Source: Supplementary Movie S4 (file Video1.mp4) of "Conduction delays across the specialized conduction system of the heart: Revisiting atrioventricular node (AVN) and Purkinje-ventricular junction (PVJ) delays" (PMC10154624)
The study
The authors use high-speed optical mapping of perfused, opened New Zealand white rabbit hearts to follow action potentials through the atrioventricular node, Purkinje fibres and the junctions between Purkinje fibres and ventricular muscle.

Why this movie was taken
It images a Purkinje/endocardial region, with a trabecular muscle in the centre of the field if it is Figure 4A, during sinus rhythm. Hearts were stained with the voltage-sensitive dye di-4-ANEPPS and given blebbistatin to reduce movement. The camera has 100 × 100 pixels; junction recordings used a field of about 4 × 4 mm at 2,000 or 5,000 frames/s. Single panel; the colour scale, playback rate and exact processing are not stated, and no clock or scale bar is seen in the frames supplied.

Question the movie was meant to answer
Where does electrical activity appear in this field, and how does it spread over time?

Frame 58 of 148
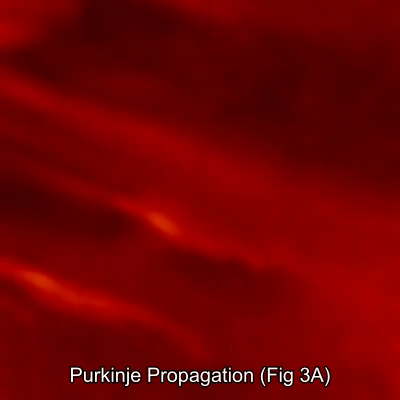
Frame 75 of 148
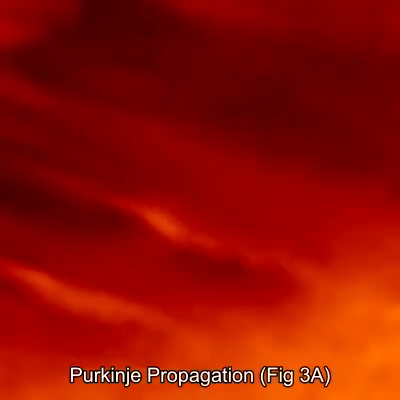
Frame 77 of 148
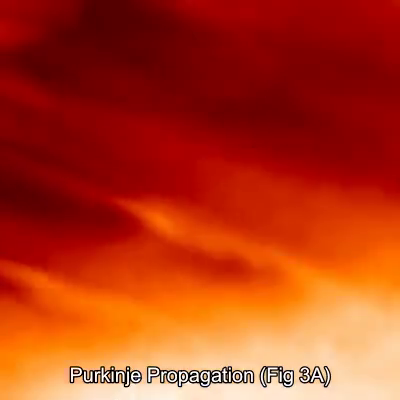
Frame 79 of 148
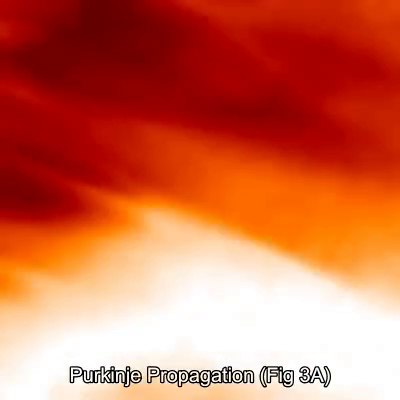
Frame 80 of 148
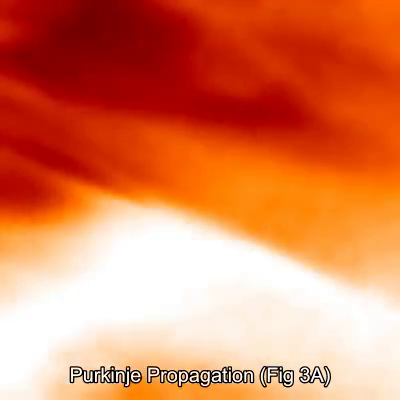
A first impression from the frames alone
The band that carries the early wave is among the last muscle to fire. Seen: the weak early wave runs the length of the trabecular band at frames 49-60. The wall muscle outside that band then fires first (75-82), and the trabecula gives its main crest only at 85-91. If the early wave is Purkinje, the muscle nearest to it does not respond first. Inference: Purkinje tissue on the trabecula may be insulated transit cable with few working junctions, while the wall muscle is fed by a junction near or outside the far corner. A long local junction delay is the alternative. This competes with the earlier idea that Purkinje cells seed the trabecula along its length.

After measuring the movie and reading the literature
Heart strand carries early signal but peaks late
In one beat of one opened rabbit heart, a faint early signal runs along a strand of muscle whose own main signal peaks later than the wall on either side; the authors plotted this and suggest the conducting fibres pass through without connecting there.

The claim was that the strand of heart muscle carrying a faint early wave is among the last to fire. What follows rests on one beat in one heart. Raw traces, other beats, the strand's far attachment and tissue stains were not available, so the cause is untested.

A weak signal enters at the right and runs leftward along one oblique band, peaking from frame 53-54 to 58. It is confined to the band and well above baseline noise. The main signal then peaks at a median of frame 80 in the wall below, 84 in the muscle above and 86 in the band. In 12 of 12 columns the latest strip, frames 85-90, peaks after the muscle on both sides. The top edge of the field is later still.

The onset went against the claim. The band reaches half its rise at frame 78.5, before the outside median of 79.8, and before the muscle above it. By mid-crest it is only one frame later than outside, and 35% of outside pixels are later. Its crest is broad and mixed. Subtracting fitted neighbours leaves a later component at frames 87-90 in 6 of 6 columns. So the band peaks late; it does not start late.

The best explanation is an insulated Purkinje strand passing through, its muscle invaded later from beyond the field. The gap reads as about 35 ms in Figure 4A, long for the paper's 2-13 ms junctions. The entry site is inferred. A fixed local delay remains possible, since the gap is constant and both waves run the same way.

This is in the source paper. Its traces plot the late trabecular peak and earlier wall peak. Its Discussion says of this figure that the impulse crosses without immediately triggering neighbouring muscle, that junctions may be absent here and that this serves remote regions. The moderator band is a close parallel. Only the explicit order of peaks is left over.

It repeats in 0 of 4 distinct movies, two of which do not test it. In Video2 the muscle at the early signal fires first, the opposite order.

A fainter bump crosses the lower wall at frames 44-46, over 543 pixels against 3-102 in control windows, though its height does not exceed the quiet-frame maximum. If real, the wall has its own earlier signal and the nearest muscle was not clearly skipped. It stays a lead.

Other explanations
1. Long local junction delay along the trabecula, about 18%. For: constant gap of 31-33 frames. Against: about 35 ms exceeds the paper's 2-13 ms and its longer 5-15 ms class and the 5-8 ms set in one model. 
2. Two early waves, faint in the wall and strong on the trabecula, each followed by its own muscle after about 32-34 frames, about 15%. For: the 543-px bump, right to left, frames 46 to 44. Against: peak score no higher than the quiet-frame maximum (11.1 against 11.9), near the label and field edge, and the legend says other regions lack two upstrokes. 
3. Lateness mostly from optics, mixing of depths or per-pixel scaling, about 10%. For: onset not late, broad composite crest. Against: a later residual remains in 6 of 6 columns. 
4. Early wave as scattered light or drift, about 2%. It moves, is confined, and comes about 25 frames before any large source in view.

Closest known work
Nearest: PMC10154624, the source (opened): same field and the same no-junction explanation. Left over: only the stated order of peaks (wall before trabecula), which its traces already contain, and the unreported faint wall bump. 
PMC7661046 (opened in passages): moderator band with Purkinje and muscle as two uncoupled compartments; capture of Purkinje pre-excites the free wall and activates the distal band muscle backwards (citing its simulation figure); wall-to-band latency 12.7 +/- 6.1 ms in sheep. Same logic; different species, structure, pacing and scale. 
PMC12089142 (opened in passages): not all Purkinje-muscle junctions are active at rest; cites Overholt 1984, not opened. 
PMC7312736 (opened in passages): canine false tendons hold Purkinje fibres end to end; late strand muscle not seen in those passages. 
PMC6010581 (opened in passages): modelled Purkinje-to-muscle delay 7-8 ms.

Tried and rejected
Early wave as scattered light or drift: rejected on confinement, motion and control windows. 
Sharp steps in the peak-time map as real: partly rejected; half-rise and mid-crest maps are smoother, because two competing peaks make the edges. 
'Last to start': rejected; half-rise is not late. 
Neighbours' light as the whole late crest: rejected by the residual. 
Direction of travel to separate local seeding from end feeding: abandoned, both waves run the same way. 
Video9 as an independent control: rejected, identical to Video4.

